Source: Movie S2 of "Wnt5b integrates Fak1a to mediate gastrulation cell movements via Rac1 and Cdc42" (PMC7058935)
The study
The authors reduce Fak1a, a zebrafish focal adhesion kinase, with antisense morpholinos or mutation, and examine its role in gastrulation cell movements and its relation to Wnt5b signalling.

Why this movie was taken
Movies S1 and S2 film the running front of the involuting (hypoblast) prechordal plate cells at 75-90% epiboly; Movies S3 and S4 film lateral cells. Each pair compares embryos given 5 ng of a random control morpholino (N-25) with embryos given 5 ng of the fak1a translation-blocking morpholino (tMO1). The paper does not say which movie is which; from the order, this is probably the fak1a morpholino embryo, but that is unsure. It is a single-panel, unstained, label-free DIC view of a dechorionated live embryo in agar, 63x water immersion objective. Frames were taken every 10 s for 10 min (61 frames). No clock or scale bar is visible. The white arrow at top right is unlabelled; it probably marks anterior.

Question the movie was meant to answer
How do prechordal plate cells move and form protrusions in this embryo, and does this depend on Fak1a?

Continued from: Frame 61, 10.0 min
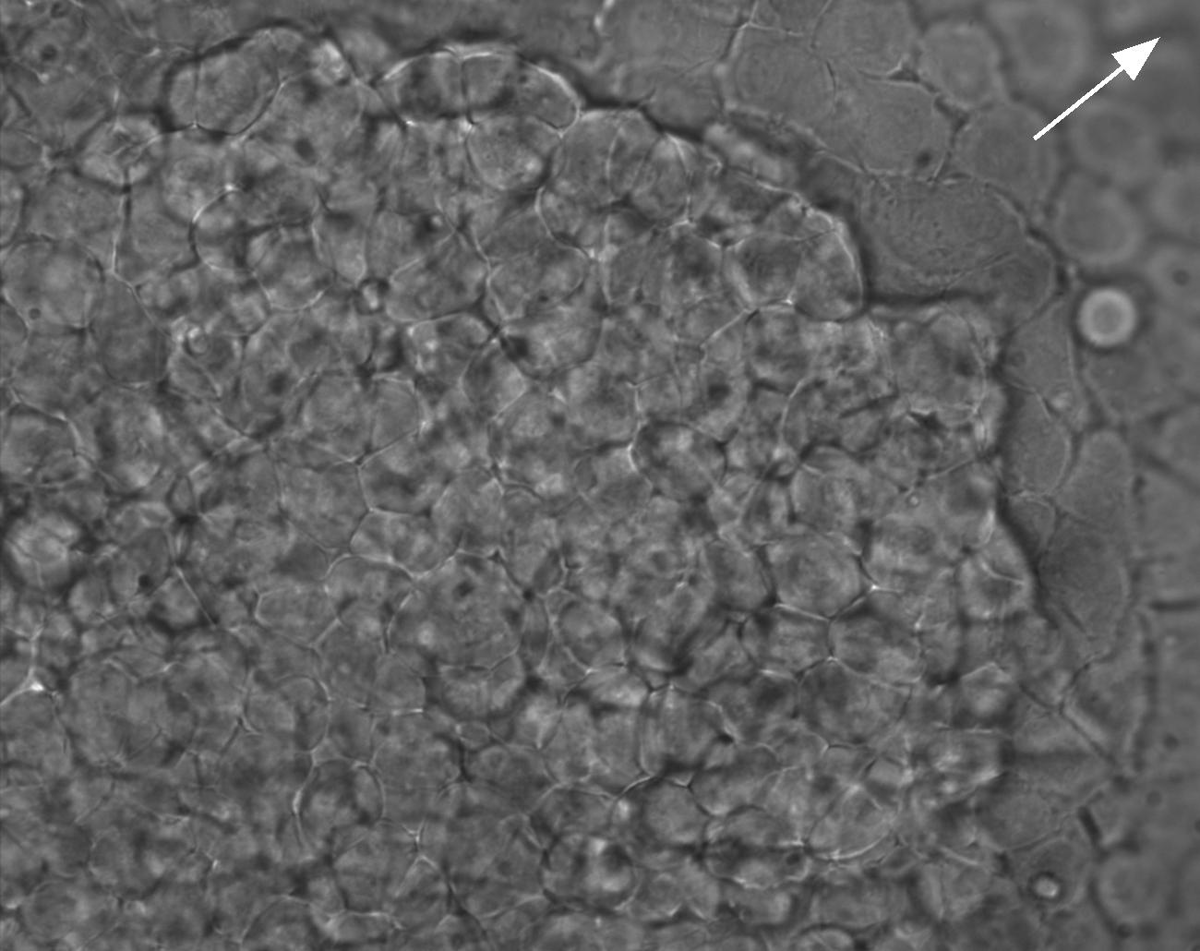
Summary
The prechordal plate migrates as one cohesive tissue along the arrow while its edge cells probe ahead; normally this carries it toward the animal pole beneath the epiblast. Deep cells move together throughout, at about a sixth of a cell diameter per minute, and cover roughly one and a half diameters in 10 min. The tissue just behind the edge covers a little over one. The flat cells ahead drift about half a diameter the same way, so net advance over them is roughly 0.7-0.8 diameter near the edge and about one in the interior.

Edge protrusions are much faster than this. At 0.2-0.7 min a dome swelled across one edge cell and refilled, as a pressure-driven bleb would. Lobes then cycled within 10-30 s; some faded, while others merged into a margin farther out (4.3 min). The same cell drew out points at 3.0 and 3.8-4.0 min and a finger-like process at 5.0 min; by 5.7 min its body occupied that space. Points, clear caps and granule-filled lobes alternated until 8.5 min. Its margin withdrew around 9.2 min and spread as a ragged clear skirt by 9.7 min.

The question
Partly. The movie shows how these cells move: they stay attached, protrude one by one, and are carried by a steady, well-aligned collective advance. Most protrusions are bleb-like (0.5, 1.8, 2.7, 7.2 min), with pointed, finger-like or sheet-like extensions (3.0, 5.0, 6.3, 9.7 min). Some are filled and kept (4.3, 5.7, 10.0 min); others withdraw (1.8, 9.2 min).

Dependence on Fak1a is not answered. Wild-type prechordal plate cells also make blebs, filopodia and lamellipodia [PMC2994655], and neither adhesions nor actin is visible. The companion Movie S1 moves differently: its cells drift at under half this speed, and only weakly along its arrow. If Fak1a loss slows migration, as loss of the TORC2 component Sin1 does [PMC4339552], this faster embryo would fit a control better than a morphant. That makes its identity less certain than the movie order suggests, but S1 is one embryo, with the front out of focus, so the pair cannot decide it.

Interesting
1. The flat cells ahead drift along the arrow at about a third of the interior's speed. Other zebrafish work finds that rear mesendoderm drags the overlying neurectoderm forward through E-cadherin-dependent contact [PMC12227548], so coupling is possible. Whole-embryo drift could explain the shared part, but not the difference between layers. Confidence: high for the difference, low for coupling. Test: track nuclei in each layer, with yolk landmarks and reduced E-cadherin.

2. Protruded space can be retained by cytoplasmic filling (5.0-5.7, 9.7-10.0 min), while deep cells advance steadily whatever individual edge protrusions do. Bleb-like and actin-driven protrusions may cooperate, and traction may also come from cells behind the visible edge. Confidence: moderate for filling, high for steady advance, low for mechanism. Test: image membrane and F-actin through the tissue depth, inhibit myosin or Arp2/3, and compare lobe retention and tissue speed with and without Fak1a.

3. One bright cell ahead of the front is angular at 0 min and gradually rounds, becoming nearly circular by 10.0 min without visible division. It may be entering mitosis, dying or being extruded; its growing bright rim suggests that focus also changes. Confidence: moderate for the shape change, low for cause. Test: film longer with histone and membrane markers and a caspase reporter.

